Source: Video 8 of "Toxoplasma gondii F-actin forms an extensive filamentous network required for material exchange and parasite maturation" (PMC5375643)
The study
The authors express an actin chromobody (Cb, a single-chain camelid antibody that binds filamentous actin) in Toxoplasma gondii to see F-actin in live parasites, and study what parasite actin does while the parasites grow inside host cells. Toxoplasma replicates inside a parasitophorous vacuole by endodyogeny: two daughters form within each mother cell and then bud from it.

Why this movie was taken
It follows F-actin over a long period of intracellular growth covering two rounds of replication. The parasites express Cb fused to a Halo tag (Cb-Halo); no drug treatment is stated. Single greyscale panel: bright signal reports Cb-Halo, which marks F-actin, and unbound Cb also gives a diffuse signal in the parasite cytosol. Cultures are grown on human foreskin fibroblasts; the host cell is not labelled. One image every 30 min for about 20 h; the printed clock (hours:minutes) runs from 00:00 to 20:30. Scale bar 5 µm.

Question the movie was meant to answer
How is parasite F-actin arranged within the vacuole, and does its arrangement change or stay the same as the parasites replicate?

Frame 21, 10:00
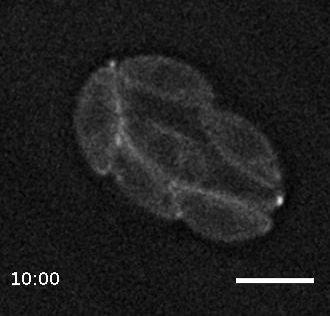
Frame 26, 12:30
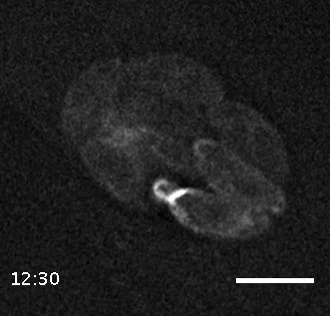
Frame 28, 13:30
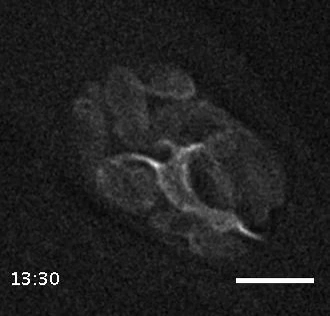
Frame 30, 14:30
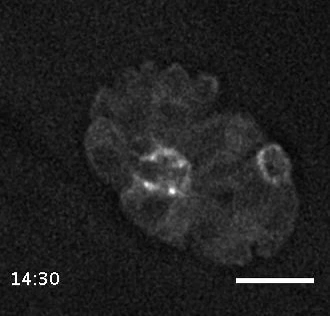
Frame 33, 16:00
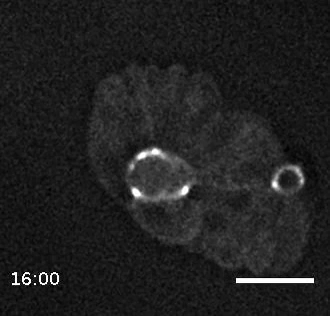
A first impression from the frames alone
A network junction grows into a rounded compartment as its arms vanish. Seen: a branched path (frame 28) becomes a ring nearly 2 µm wide with two arms (frame 29), then an armless open loop about 3 µm across (frame 30), then a closed outline about 4 µm long (frame 32). Growth of the node coincides with loss of the arms. Inference: if the strands lie in membrane tubes, tubes that lose their supporting bundle could drain membrane and cytosol into the node, giving a residual body by collapse of the network instead of only as mother-cell remnant. This could also explain why no cable reforms afterwards. Alternatives: mother remnants merging at the centre, or a parasite rounding up beside the old junction.

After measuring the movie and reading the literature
Actin network junction gives way to residual body
In one vacuole, as new daughter parasites emerge, the actin strands joining the parasites disappear and a round, actin-lined compartment appears at their junction; it is too large to be filled by the strands alone and is most likely leftover mother-cell material, though that origin was not tested directly.

Toxoplasma parasites sharing a vacuole are joined at their rear ends by a residual body, made of what dividing mothers leave behind, and by membrane tubules carrying actin. The first reader saw a network junction swell into a compartment as its arms vanished, and proposed that collapsing tubes drain into it.

What cannot be tested comes first: this movie has no membrane, inner-complex or nuclear marker and one image per 30 min, so the compartment's origin is inferred, from one event in one vacuole.

The description holds. The outline covers 2.8 µm2 at frame 29 and 9.3 at frame 32, while strand length outside the node falls from 10-15 µm to under 3 µm. But the frame 29 loop is not filled, whereas the later body holds twice the cytosolic signal, so one becoming the other is not shown. Daughters emerge over the same frames. Timing alone cannot assign cause.

Drainage as the main source fails on volume. The gain is about 18 µm3; even 20 µm of tube at full optical width holds 2.5. Surface is less decisive, since that same generous tube would supply nearly enough. Growth also continues after the arms are gone. In Video 9, one of one ionophore-treated vacuole, the node does not enlarge as arms vanish: its radius goes from about 2.4 to 2.1 µm. Its summed signal does rise transiently by 22%, so a minor contribution stays open, and that trigger is not division.

Mother remnants fit better. In Video 12, two of two mothers leave chromobody-rich material that rounds up at the daughters' rear. Four or five such remnants pooled would give the volume (inference). Three things speak against a simple version: the first division round left only small rings by eye, one Video 12 remnant shrinks again, and the 40% late growth here, from 9.3 to 13.0 µm2, has no explanation. A parasite rounding up remains a live rival. I therefore put residual-body formation at about 70%.

The paper already reports the event: its text and Figure 7A say the network collapses into rings and that F-actin retreats to the residual body during daughter emergence, with asterisks beside this compartment. Earlier work describes maternal material sloughed off at emergence. Only the size curve and volume check are new. The legend's 'before reforming' is not seen after the second collapse by 20:30, in this one vacuole. The event is real and known; the proposed mechanism is unsupported.

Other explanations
1) Tube drainage as the main source (about 5%). For: same time and place; in Video 9 the summed Cb of the node rises transiently from 65,100 to 79,300 (f13 to f31, +22%) as arms fade, so some arm signal may enter the node; it is back to 69,100 by f40 and some pixels saturate. Against: f29-32 needs about 18 µm3; 20 µm of tube at the full optical width 0.4 µm holds 2.5 µm3, and 10 µm at 0.1-0.2 µm holds 0.08-0.31. Surface is a weaker argument: need about 26 µm2, and the most generous tube gives 25. Growth goes on after arms are gone. In Video 9 (1 of 1) the node outer half-maximum radius, independent of the first threshold, goes 13.5 to 11.75 px (f1 to f40; about 2.4 to 2.1 µm), so it does not swell; the trigger there is ionophore, so this is not a like-for-like control. 2) Parasite rounding up by the junction (about 15%). For: 4 µm size, filled interior, a neighbour that also becomes rimmed in f35-42. Against: rim 4-6x cytosol for 6 h, at a network node. 3) Focus shift or rotation hiding arms (about 5%): arms absent for 12 frames, but depth is unknown. Remainder about 5%: mixed or stress-related swelling during long imaging.

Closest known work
Nearest: PMC5375643 (source; relevant passages and seven figure files opened): same movie and event; only the size curve and the volume check are added here. PMC4134349 (opened in passages): maternal material is sloughed into the residual body at emergence and maternal IMC salvaged over about 2 h; same stage, no actin. PMC6744512 (opened in passages): residual body as a storage and sorting station on the F-actin network, enlarged with maternal organelles after actin disruption. PMC6372287 (opened in passages): FRM3 makes residual-body F-actin; enlarged residual bodies after MyoF deletion. PMC6785269 (opened in passages): residual body holds maternal remnants; a normal central one needs CAP. PMC5477499 (not opened; abstract only): myosin-dependent cell-cell communication.

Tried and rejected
Hole-filling of a thresholded mask left no closed hole in f30, 31 and 33; replaced by closed ridge tracing with overlays inspected. The first Video 9 node area used a threshold tied to cytosol brightness, which varied; repeated with a half-maximum radius, which kept the lack of growth but gave a smaller shrinkage. A filled-body detector for round one against round two was not specific and is not used. A fluorescence balance was not used because of saturation and filtering. Video 12 areas before frame 32 are unstable. Searches found no report of residual-body growth by tube drainage, weak evidence because only titles and abstracts are searched.

